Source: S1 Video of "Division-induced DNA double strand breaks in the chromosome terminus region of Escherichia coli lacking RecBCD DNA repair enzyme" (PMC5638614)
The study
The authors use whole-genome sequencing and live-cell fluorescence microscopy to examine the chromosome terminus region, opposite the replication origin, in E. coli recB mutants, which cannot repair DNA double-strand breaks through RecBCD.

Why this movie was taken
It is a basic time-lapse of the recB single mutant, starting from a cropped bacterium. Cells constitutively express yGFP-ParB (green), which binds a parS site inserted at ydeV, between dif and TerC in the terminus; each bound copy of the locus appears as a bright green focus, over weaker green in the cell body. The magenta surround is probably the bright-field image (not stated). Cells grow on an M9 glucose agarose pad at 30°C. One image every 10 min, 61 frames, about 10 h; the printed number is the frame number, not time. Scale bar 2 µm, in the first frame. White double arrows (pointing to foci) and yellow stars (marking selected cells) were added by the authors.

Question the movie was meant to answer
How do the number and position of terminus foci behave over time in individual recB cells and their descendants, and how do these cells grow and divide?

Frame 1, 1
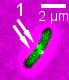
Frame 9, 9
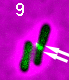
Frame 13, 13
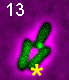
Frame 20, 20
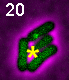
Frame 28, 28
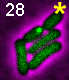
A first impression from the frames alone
Terminus loss recurs at every division of one line, with the survivor able to recopy the locus each time. Seen: at each of the first six divisions one daughter ends with a lasting absence of the ydeV focus (frames 2-4, 11-13, 19-20, 26-28, 36-37, 49-50), while its sister moves the locus to midcell and divides again. The seventh looks similar. Inference: independent accidents would not be expected to strike only this line every time, so the survivor probably passes on a chromosome defect, such as an unrepaired arm attached to an intact circle and cut at each septum closure. This follows the published model for recB mutants; breakage itself is not seen.

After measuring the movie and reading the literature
Mutant cell sheds a damaged daughter each division
In this E. coli mutant that cannot mend broken chromosomes, one selected lineage produced a daughter lacking the marked chromosome-end site at six of six clear divisions (a seventh is tentative), an inherited defect the authors report in this very paper and explained mechanistically in 2018.

What cannot be tested here comes first: the movie shows one locus in one selected lineage, so it cannot reveal chromosome shape, breakage or cause.

The observation itself is real. In this recB line, six of six clear divisions produce one daughter with no lasting terminus spot, while its sister brings the spot to midcell and divides again. Two separate spots precede each of these six losses. A seventh division (frames 58-59) looks alike, but only one elongated spot precedes it and three frames follow, so I count it as tentative.

Ranking every spot in every frame puts the strongest on the dividing line in 59 of 61 frames. Frame 1 fails because the script masked the foci, and in frame 59 a one-frame spot on a shed cell narrowly wins. Late frames are weak: in 48-50, 53-54 and 61 the survivor's own spot is near background. An earlier threshold search missed it often, and contrast in the sixth shed cell nearly meets the survivor's in frames 53-54.

Serial loss repeats in four of four other recB-type movies opened: S2, S3, S5 and S6. It is not seen in the dif control with working RecB, where both daughters lose the focus. The pattern is not invariable. S2 and S3 contain normal divisions, S5 has a loss in both daughters, and the S6 run ends with a loss outside division.

Five further independent losses at the published 17.7% rate would have a chance near 0.00017, but this cell was cropped because it shed at once, so the number only illustrates. The firm evidence is the authors' pedigree count: 350 divisions, with 74.5% of followed events transmitted. Of 27 recB events followed beyond three generations, 19 continued and eight did not.

The source paper reports the finding outright. Fig 2F appears to be this movie to frame 37, and the text states that the surviving cell makes a focus-less cell at each generation and that no pole bias was found. Fig 8 draws a heritable scar. The reader's mechanism is the sigma-chromosome model of PMC5862497, where recA loss reduces transmission and a linearised terminus abolishes it. Applying it to this cell is inference.

What is left is one run that equals or barely exceeds the published 'up to five' generations. Interest is low.

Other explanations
1) Independent accidents at each division: 0.00017 for five further losses and 74.5% published transmission argue against; selection of the cell weakens the movie-only number; below 1%. 2) Focus, bleaching or ParB dilution hiding a spot: shed cells 1-5 keep bright bodies while the survivor's spot shows in the same frames, so below 2% for losses 1-5; about 5% for loss 6; about 30% for loss 7. 3) Unresolved chromosome dimers: these cost both daughters the focus and delay division (text), and dif recB has the same initial rate, 17.5% of 498; about 2%. 4) A lineage with unusually fragile forks that break afresh each time: looks heritable too and is not excluded by this movie; non-heritability on linear chromosomes argues against; about 4%. 5) Old-pole inheritance: by eye the survivor has the older pole in 5 of 6 scorable divisions (two-sided p 0.22); the authors saw no pole bias; not supported.

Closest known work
PMC5638614 (opened; source): same movie and same heritable loss, counted over pedigrees; mechanism left as an unknown scar. PMC5862497 (opened in passages; Sinha et al. 2018, same group): same phenomenon with the sigma-chromosome model the first reader restates, tested with recA, exonuclease, tus and linear-chromosome strains; its S1 Video legend describes runs of four losses, returns to normal division, and loss of both foci after four heritable events. Differs only in that this lineage runs to six clear losses, against 'up to five' generations in the source text. PMC7326373 (review, not opened, abstract seen). What is left as new: at most the length of one run.

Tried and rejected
Pole-age bias: 5 of 6, p 0.22, and authors report none. Thresholded spot search as proof of late absence: rejected, it misses the survivor late; replaced by ranking, which is still weak in frames 48-50, 53-54 and 61. Boxes for the first two shed cells in a check: misplaced, discarded. Independence probability as a formal test: rejected, the cell was selected. Slower cycle before loss six (about 12 frames): one interval, not pursued.

